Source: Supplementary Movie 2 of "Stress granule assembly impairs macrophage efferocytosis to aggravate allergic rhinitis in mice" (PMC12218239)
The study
The authors use mouse models of allergic rhinitis, patient tissue and cultured macrophages to ask whether stress granules (cytoplasmic bodies without a membrane, made of RNA-binding proteins and untranslated mRNA) play a part in the disease.

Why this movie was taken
It is a photobleaching (FRAP) test in RAW 264.7 cells, a mouse macrophage line, transfected with GFP-tagged G3BP1 (green), a scaffold protein of stress granules. The cells were given house dust mite allergen (HDM). On a Leica DMI8 confocal microscope, a light pulse was set to bleach 70-80% of the GFP signal in a rectangular region, and the fluorescence was then followed. Single panel, one colour. The printed scale runs from 0 to 25 µm. No clock is printed; the caption mentions 1 min, but the frame interval is not given. An orange arrow appears in some frames; the text does not explain it, and it may mark the bleached region. Companion movies use arsenite or nasal macrophages.

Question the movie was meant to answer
How does the G3BP1-GFP signal in the bleached region behave over time after the pulse?

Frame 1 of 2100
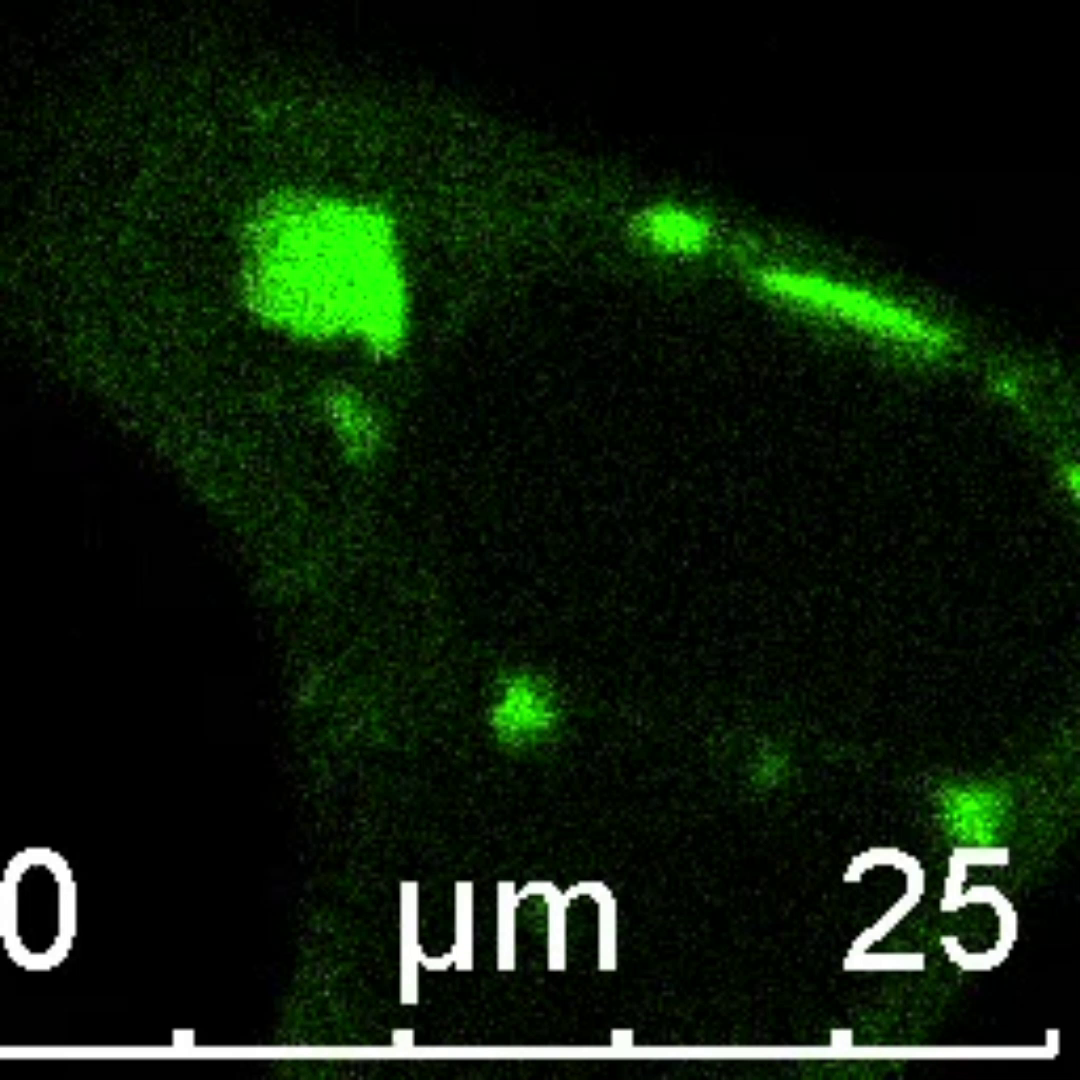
This HDM-exposed macrophage holds G3BP1-GFP in two pools: a dilute one spread through the cytoplasm, and a concentrated one in granules from under 1 µm to about 5 µm long. The large dark oval is almost certainly the nucleus, from which G3BP1 is largely excluded. The granules sit around it, and the longest, about 5 µm by 1 µm, is a rod lying where the cytoplasm thins between nucleus and cell edge, perhaps squeezed into that gap.

In other cells, stress that stalls translation releases mRNA from ribosomes. G3BP1 dimers bind that RNA and each other through many weak contacts, condensing into stress granules. Their G3BP1 keeps exchanging with the cytosol, with recovery half-times from about 2-3 s [PMC4344486] to about 20-35 s [PMC5014549] in arsenic-stressed U2OS cells. Strong G3BP1 overexpression can also nucleate granules [PMC13036192], so this frame alone cannot credit HDM with making them.

Bleaching will tag one population of molecules as dark. If G3BP1 is mobile, unbleached molecules should refill the region; if it is locked in a solid-like assembly, the region should stay dim.

No bleached rectangle is evident yet, so the cell is probably in its pre-pulse state. The largest granule, beside the nucleus, looks uniformly bright, but much of its signal is at the top of the display range, which could hide internal differences. Its angular outline is not the rounded shape of a simple liquid droplet, but shape alone does not reveal mobility.

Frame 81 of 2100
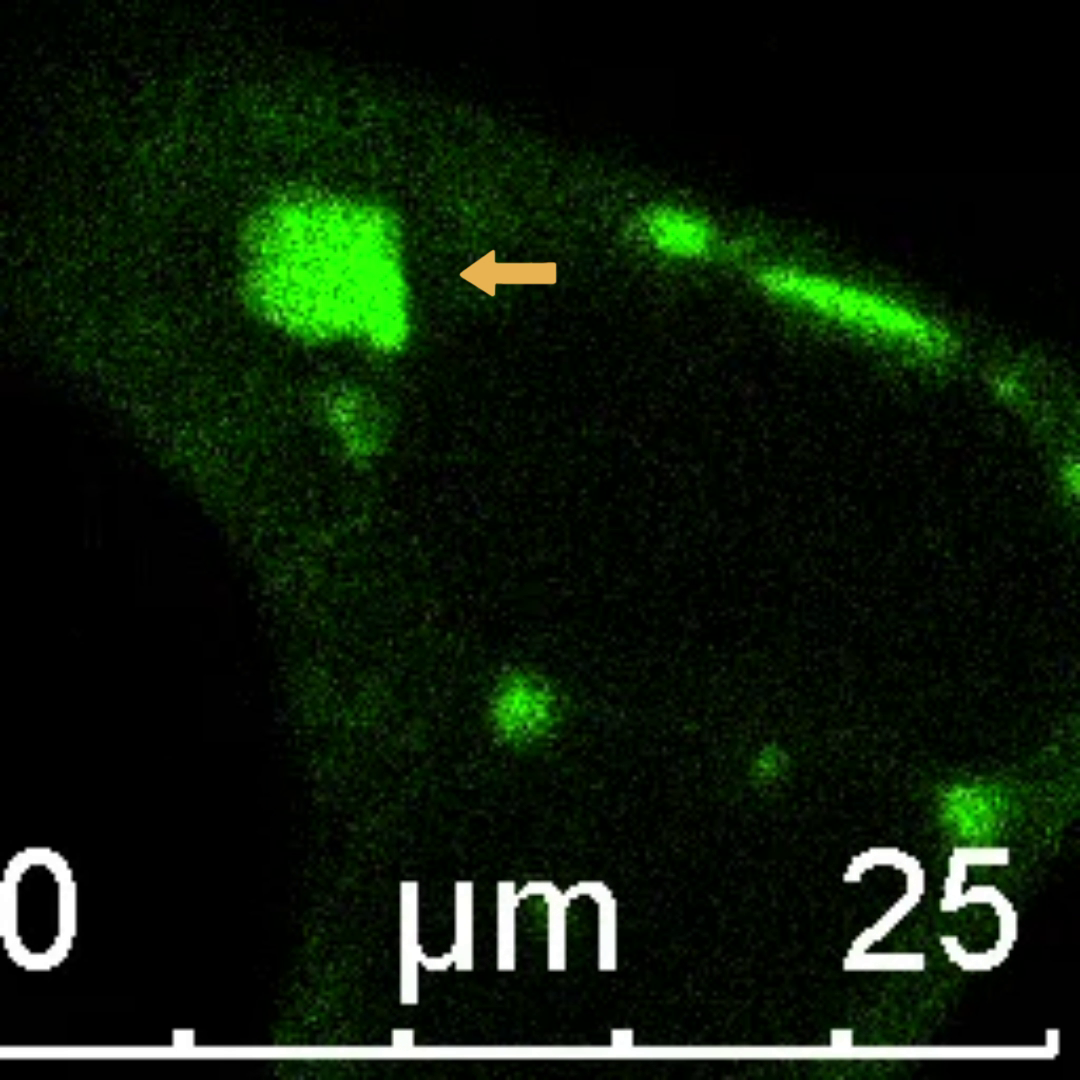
The macrophage's granules are stable as structures: they neither grow, fuse nor dissolve, and each keeps its place beside the nucleus. The largest granule keeps its angular outline and its corner toward the nucleus and is still near the top of the display range, so the pulse has not visibly hit yet. The arrow now points at this granule, making it the probable bleach target.

Constant brightness does not mean the molecules are still. If G3BP1 enters and leaves the granule at equal rates, the exchange is invisible while every copy is fluorescent, and a locked assembly would look the same.

The signal is not quite constant, though. Two mid-sized unclipped granules have already lost about a tenth of their fluorescence and the dilute pool a few percent, while all stay in place. This is probably GFP bleached or switched dark by the imaging light, with a small focus change possible, rather than G3BP1 leaving, because the cytosol does not gain what the granules lose. Clipping would hide a similar loss in the largest granule. Any refilling will have to be judged against this background fading.

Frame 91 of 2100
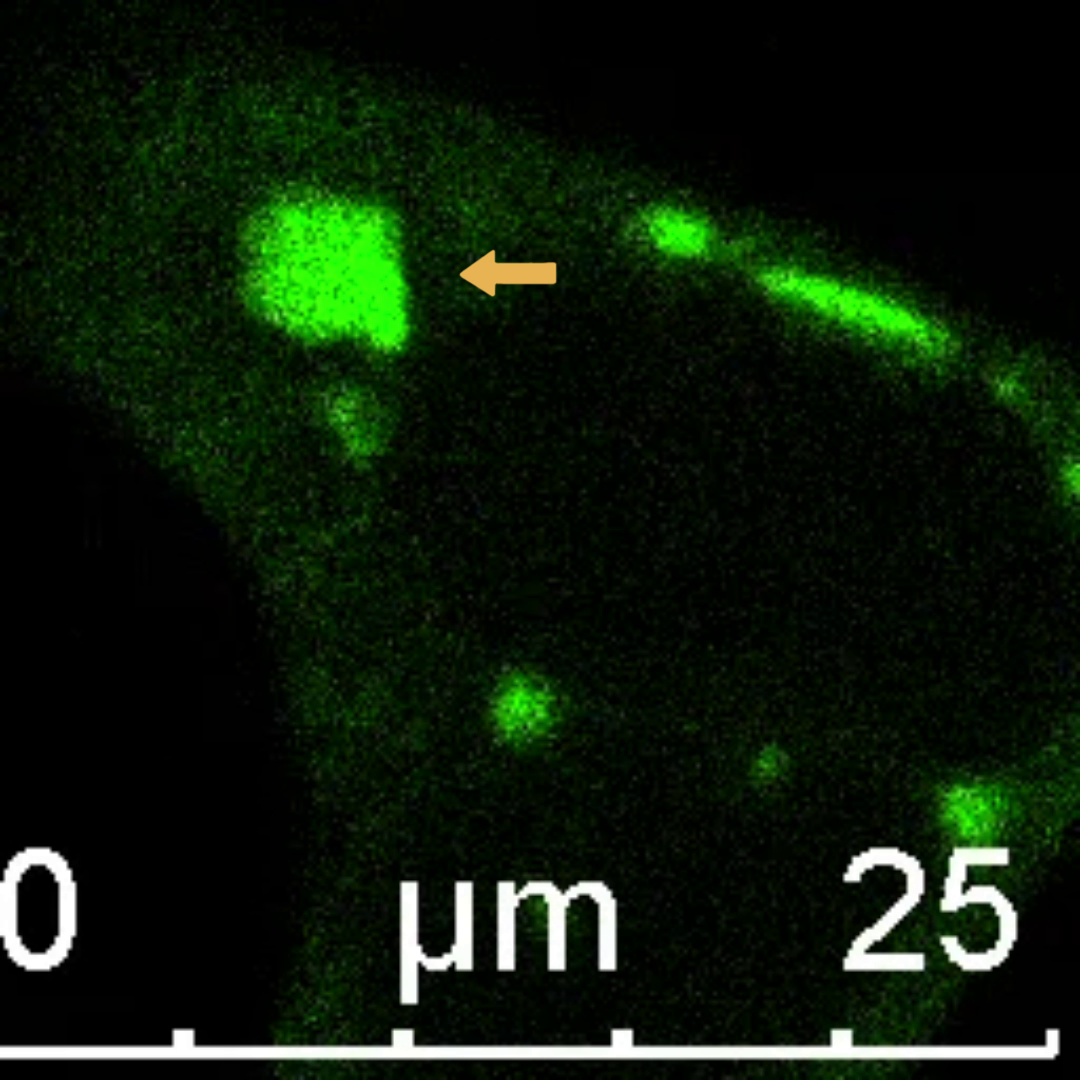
The macrophage's G3BP1-GFP has not visibly changed: the arrowed granule is still near the top of the display range, and the smaller granules and dilute cytoplasmic pool keep their places. The bleaching pulse has therefore not yet reached the granule. The movie holds each acquired image for ten frames, so this stretch spans no more than about one new image. It adds little evidence that the granules are stable and says nothing about whether G3BP1 is exchanging. The unbleached state remains the baseline against which any loss and refilling will have to be judged.

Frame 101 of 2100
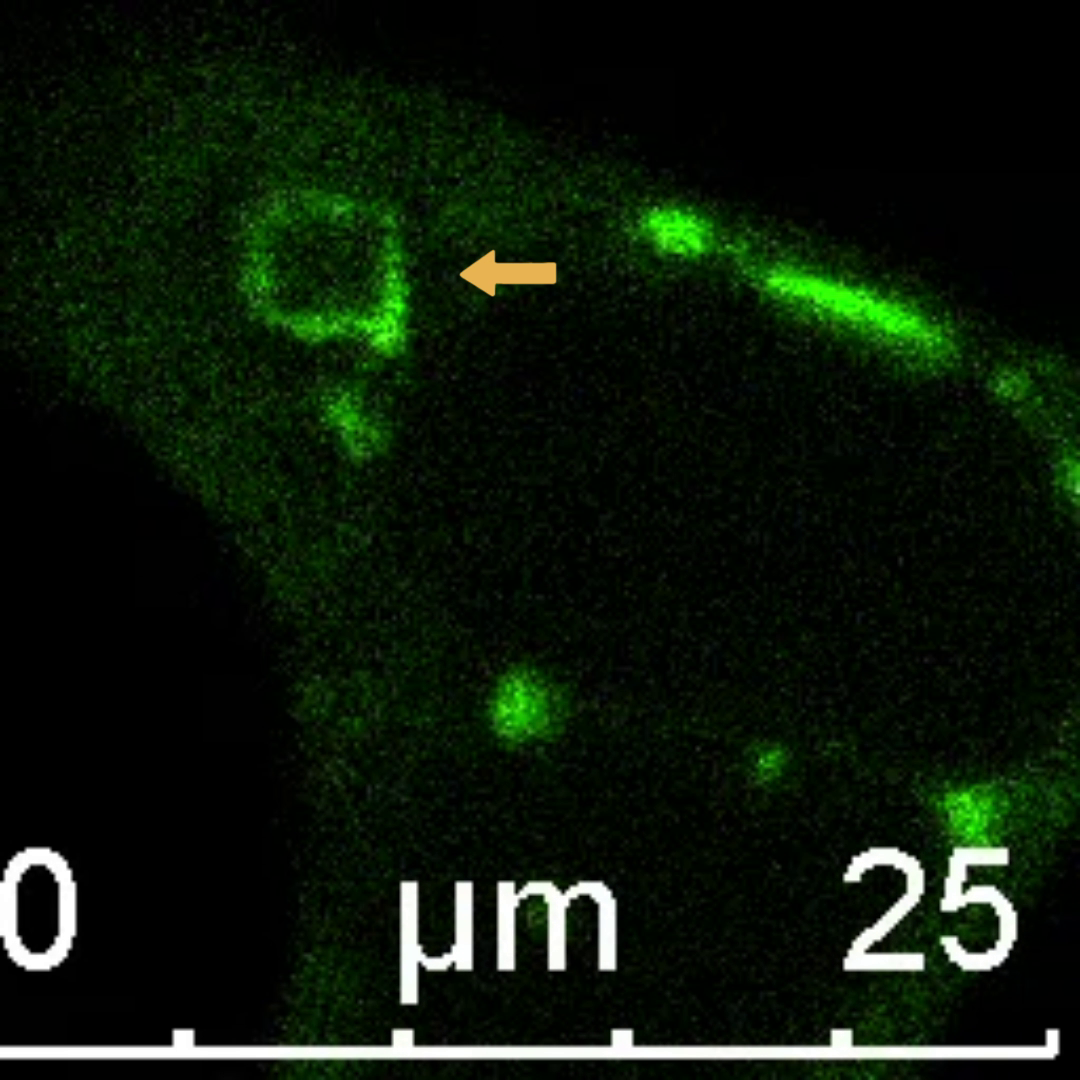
The pulse has now destroyed the GFP fluorescence of most G3BP1 in the interior of the arrowed granule, at least 85% of its signal, confirming it as the target. The interior has dropped to about the level of the surrounding cytoplasm, but the granule probably has not hollowed out or dissolved: its outer outline and the corner toward the nucleus are essentially unchanged, so the G3BP1 is most likely still there, only dark.

A fluorescent rim remains, strongest at that corner. The simplest reading is that the bleach rectangle fell just inside the granule, sparing its edge in part: the rim has lost roughly 40% of its signal and the corner at least a quarter. Fresh G3BP1 entering from the cytosol could also add to the rim, but one early image cannot separate the two. The fairly sharp border between rim and interior shows that bright and dark molecules have not yet mixed across the granule.

The other granules keep nearly all their signal, so the loss is mostly local. The dilute pool has dimmed by several percent. Stray bleaching of cytosolic G3BP1, or bleached copies already leaving the granule, could explain that; either way the cytosol and the rim can still supply fluorescent G3BP1.

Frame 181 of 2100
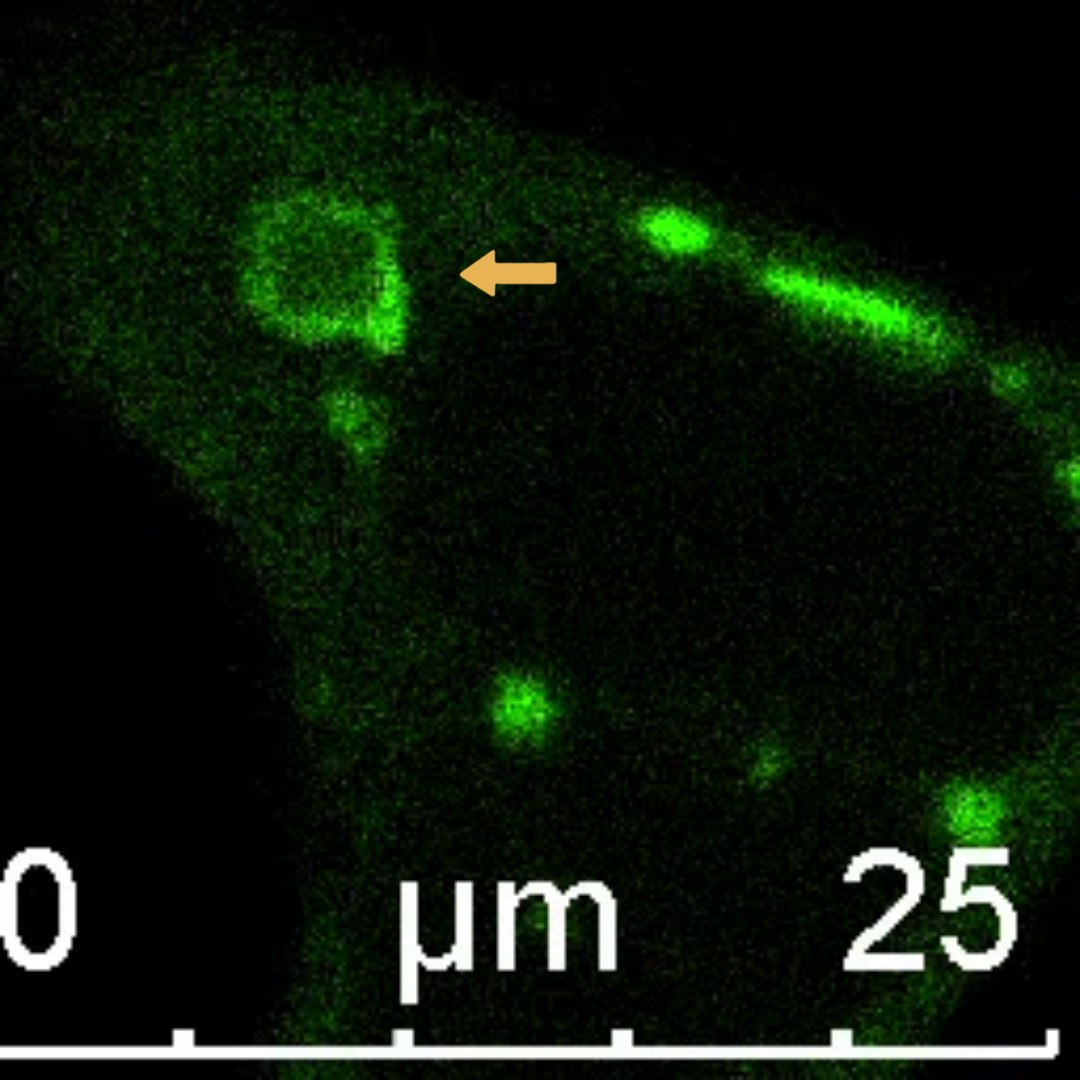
The arrowed granule has begun to regain fluorescent G3BP1, so at least some of its G3BP1 is mobile. The interior climbs from about the cytoplasmic level to roughly twice it, fastest in the first few images after the pulse. Bleached copies are probably leaving while fluorescent ones enter and rebind RNA and neighbouring G3BP1.

Where the signal returns says how. Most of the interior rises by nearly the same amount, the centre as much as the parts nearer the edge. That is what entry from the cytosol throughout the granule would give, if G3BP1 diffuses through it quickly compared with how long it stays bound; supply from above or below the focal plane would look similar. Only beside the bright band toward the nucleus is the gain clearly larger, which fits some inward spread of the copies the pulse spared there.

Mixing within the granule alone should drain the rim, yet the rim does not dim, which favours a contribution from the cytosol. Some bleached GFP may also recover spontaneously, especially in the fast first step.

The granule keeps its outline and its neighbours persist, so molecules turn over within a lasting assembly. The interior remains far below its starting brightness, and without a frame interval, no rate in seconds can be given.

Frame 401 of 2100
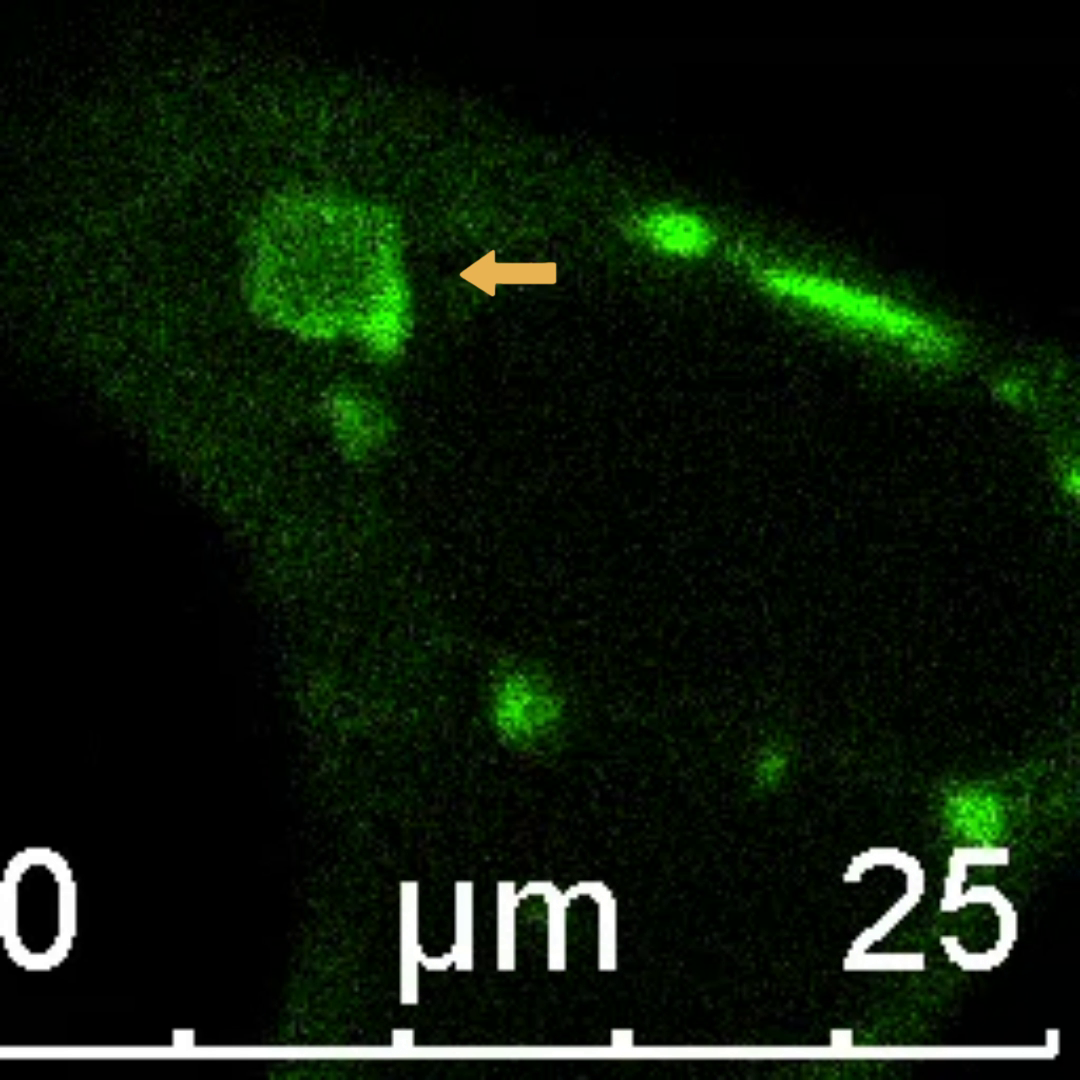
The bleached granule keeps exchanging G3BP1, and fluorescent copies now occupy its whole interior, which stands at nearly three times the level of the surrounding cytoplasm. The ring closes because the dark interior brightens as a whole while the rim gains little: the centre gains about as much as regions halfway to the edge. An inward-moving front would have left the centre behind, so the pace is probably set mainly by how fast G3BP1 releases RNA and partner proteins, rather than by how slowly it travels to the centre.

The interior gains signal without a matching loss from the rim, so mixing within the imaged plane does not explain it all. Net entry from the cytosol is likely, though unbleached granule material above or below the plane could contribute.

The corner toward the nucleus remains brightest, so bright and dark copies have not fully mixed; some G3BP1 there may be held more tightly. The granule's outline and its neighbours persist while its molecules turn over. Recovery is still partial, so a slow or immobile fraction remains possible.

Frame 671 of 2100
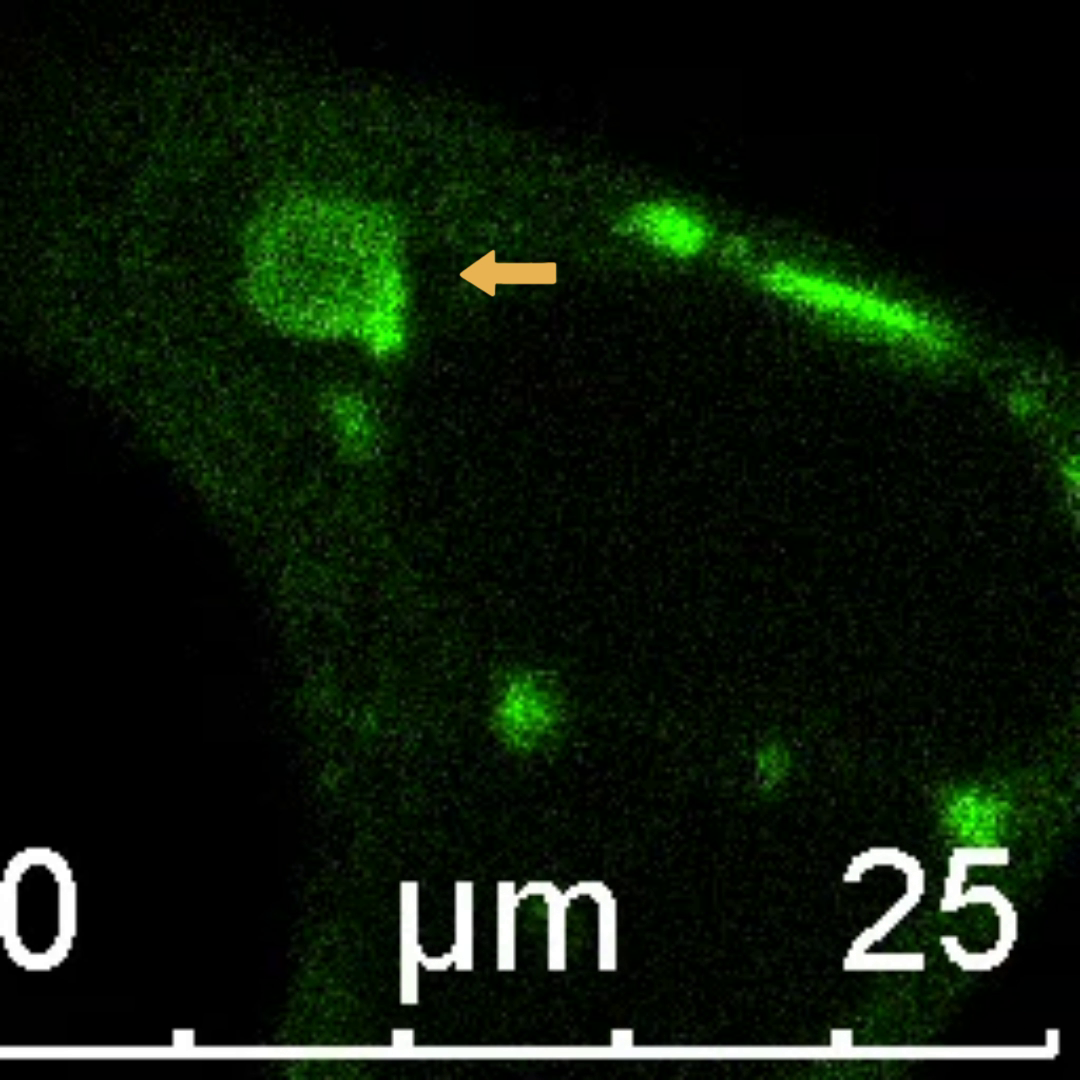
The granule keeps taking in fluorescent G3BP1, but more slowly: its interior brightens by about a fifth over this stretch, at roughly 60% of the pace of the previous one. The dim centre now nearly matches the former rim along most of the edge, and since that rim is not dimming, the levelling reflects entry of new copies rather than sharing of old ones. Copies that bind weakly have probably been swapped already, leaving those held longer by RNA or by neighbouring G3BP1.

The interior is still well below its pre-pulse brightness, but this need not mean that the rest is immobile, because it is still rising. Depletion explains only part of the gap: the pulse removed nearly a fifth of the G3BP1-GFP signal in this view, yet the cytosol supplying the granule is only about an eighth dimmer than before it.

The side and corner toward the nucleus stay brightest. If molecules moved freely throughout the granule, this difference should fade, so that part may be denser, or exchange more slowly and so keep its unbleached copies. The neighbouring granules persist with only small shifts in position and shape, so turnover continues without the assemblies dissolving.

